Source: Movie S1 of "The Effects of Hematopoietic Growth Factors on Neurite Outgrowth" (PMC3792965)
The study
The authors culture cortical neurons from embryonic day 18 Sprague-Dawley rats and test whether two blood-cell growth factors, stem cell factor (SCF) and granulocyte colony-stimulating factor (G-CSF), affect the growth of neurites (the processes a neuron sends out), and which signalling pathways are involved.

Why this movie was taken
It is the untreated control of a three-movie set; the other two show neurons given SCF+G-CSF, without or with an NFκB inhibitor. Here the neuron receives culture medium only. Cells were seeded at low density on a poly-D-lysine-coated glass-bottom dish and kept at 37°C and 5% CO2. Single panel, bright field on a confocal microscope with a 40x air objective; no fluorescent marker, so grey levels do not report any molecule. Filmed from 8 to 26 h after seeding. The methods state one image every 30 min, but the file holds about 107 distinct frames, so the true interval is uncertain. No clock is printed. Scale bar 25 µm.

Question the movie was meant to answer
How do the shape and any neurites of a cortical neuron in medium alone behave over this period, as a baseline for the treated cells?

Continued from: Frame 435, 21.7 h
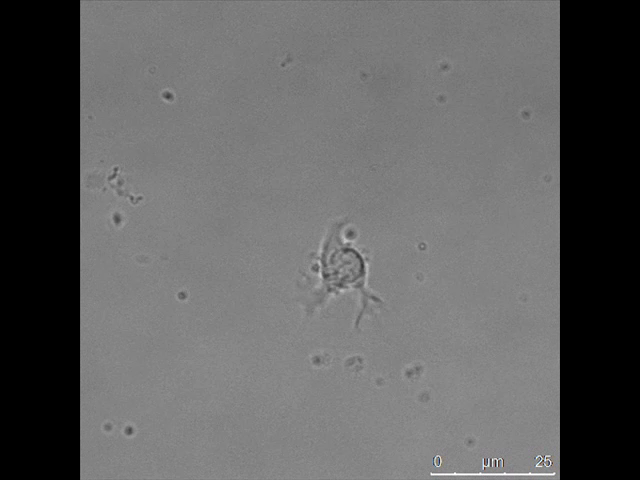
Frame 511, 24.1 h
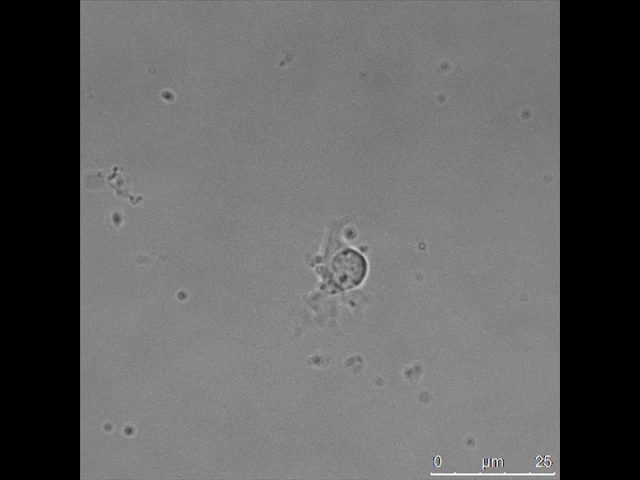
The neuron has turned its lower side from separate spiky processes into a broad, thin lamella, while its upper cone persists. By 22.5 h the forked process is gone, leaving a thin spike from the other lower corner. From 22.9 h faint streaks spread there, and at 23.3 h a dark, kinked ridge about 5 µm long lies roughly 6 µm from the soma, with only faint material between. It is then replaced by curved ribs, and by 24.1 h by a ragged veil about 8–9 µm deep. The ridge was probably a ruffle folding up from a nearly invisible sheet, although drifting debris could look similar. Several earlier dark, short-lived "processes" may likewise have been folds.

The upper cone, about 6–7 µm deep, outlasts every change here, but it is pale and has not clearly lengthened. Lasting adhesions could hold it without a microtubule-filled shaft.

The nucleus, about 7.5 µm wide, is sharply outlined, with granules, probably organelles, crowded along its lower flank beside the cone's base. At about 24 h the neuron is active but still lacks a proven neurite.

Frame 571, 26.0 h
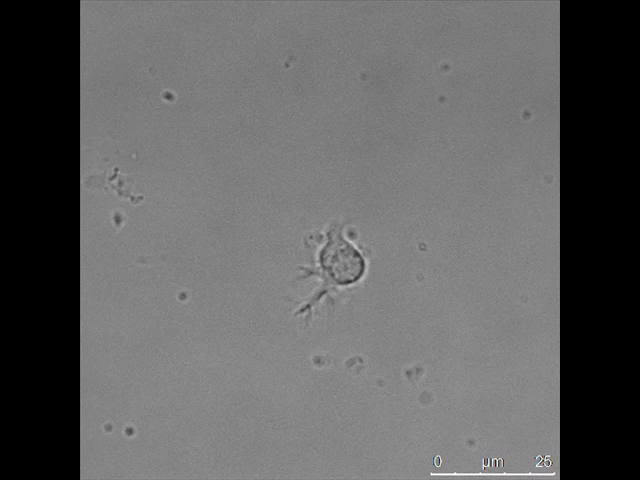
The neuron has condensed its lower lamella into discrete processes and then narrowed these to one main branch, still without proven outgrowth. By 24.7 h the ragged veil gathers into a tapering process about 10 µm long at one lower corner. By 25.1 h several pale, straight processes splay from the lower side, most reaching 7–8 µm beyond the soma, probably actin bundles organised within the sheet or left as it withdrew. A focus shift complicates 25.7 h. At 26.0 h only the corner process is prominent, a thin, dark shaft about 8–9 µm long with branched filaments, beside a new, shorter flank process.

That corner site persists through several real changes, so microtubules may be entering, but its reach is slightly less than at 24.7 h, and a contracted, folded lamella could look similar. The upper cone survives. It looks shorter, about 4–5 µm, mainly because granular soma has advanced into its base; its tip lies within about 1 µm of its earlier place, so it has neither grown nor collapsed. Granules again fill the rounded soma and obscure the nuclear edge.

Over 18 h in medium alone, this neuron remained active, repeatedly forming and retracting short processes without visibly establishing an axon. One cell provides only an illustrative baseline.

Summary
A dissociated cortical neuron rebuilds its shape by pushing actin-rich filopodia and lamella onto the substrate. A protrusion normally becomes a neurite only if microtubules enter and consolidate it (PMC10913830). This neuron kept starting that sequence without visibly completing it. Compact at 8 h, it formed and withdrew a fan (9.0–9.4 h), a bulge and a cap (by 11.2 h), and a process from a granular cone (12.2–12.7 h). It became multipolar at 14.1 h, then used its upper pole and lower corner in turn or together, with an upper front at 16.5–16.8 h that was lost by 17.0 h. A thicker lower process at 19.4 h was gone by about 19.8 h. An upper cone formed at 14.6, 15.6 and 17.5–19.3 h, broke up, then persisted from about 20.5 h, while the lower side spread a lamella (24.1 h) and condensed it into a branched process 8–9 µm long at 26.0 h. Granules and nucleus shifted inside a soma that barely travelled. Probably actin turnover outpaced stabilisation, but neither actin nor microtubules were labelled.

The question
The movie answers it partly. In medium alone, this neuron stayed compact and active, making short processes, mostly 5–10 µm or about one soma diameter, without visible axon formation by 26 h. The frames at 8.0, 11.2, 14.1 and 16.8 h show protrusions changing site and form; 26.0 h shows a pear-shaped soma with an upper cone and a branched lower process, a modest gain in polarity over 8.0 h. Whether that process is an early neurite is unresolved. In the companion movie, the SCF+G-CSF-treated neuron ends with long, branched processes from opposite sides, over 12 µm each. In another cortical culture about a third of control neurons were still at this first stage at 24 h (PMC11391768), so a slow untreated cell is not unusual. The file holds 39 different images, each shown repeatedly, about half an hour apart as the methods state, so shorter lifetimes and rates cannot be read, and thin membrane may escape bright field. One cell per condition cannot define the baseline or prove a growth-factor effect.

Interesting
First, the neuron reused its upper pole and lower corner: the cones at 14.6 and 26.0 h look alike despite the collapses between them. Residual adhesions or a lasting internal polarity could mark these sites. Reuse is fairly certain, its cause is not. Imaging paxillin, microtubules and the centrosome every minute would separate them.

Second, a small round body beside the upper pole keeps its place within about 1 µm from 8.0 to 26.0 h, lost from clear view mainly at 9.9–10.8 h, when granular cytoplasm lay over its site. That it is one body stuck to the dish is likely. Whether it anchors membrane and helps the recurring cone form beside it, or the match is chance, is open; confidence is low. Placing beads beside neurons and mapping later protrusions would test it.

Third, the nucleus and granules changed ends without consistently predicting a lasting process: granules filled the upper cone at 12.2 h but lay away from the front at 16.5 h. Internal polarity may be only loosely coupled to protrusion. Confidence is moderate: focus clearly shifted only around 18–19 and 25.5–25.9 h, but organelles were unlabelled. Nuclear, Golgi and actin labels with dynein inhibition would test it.

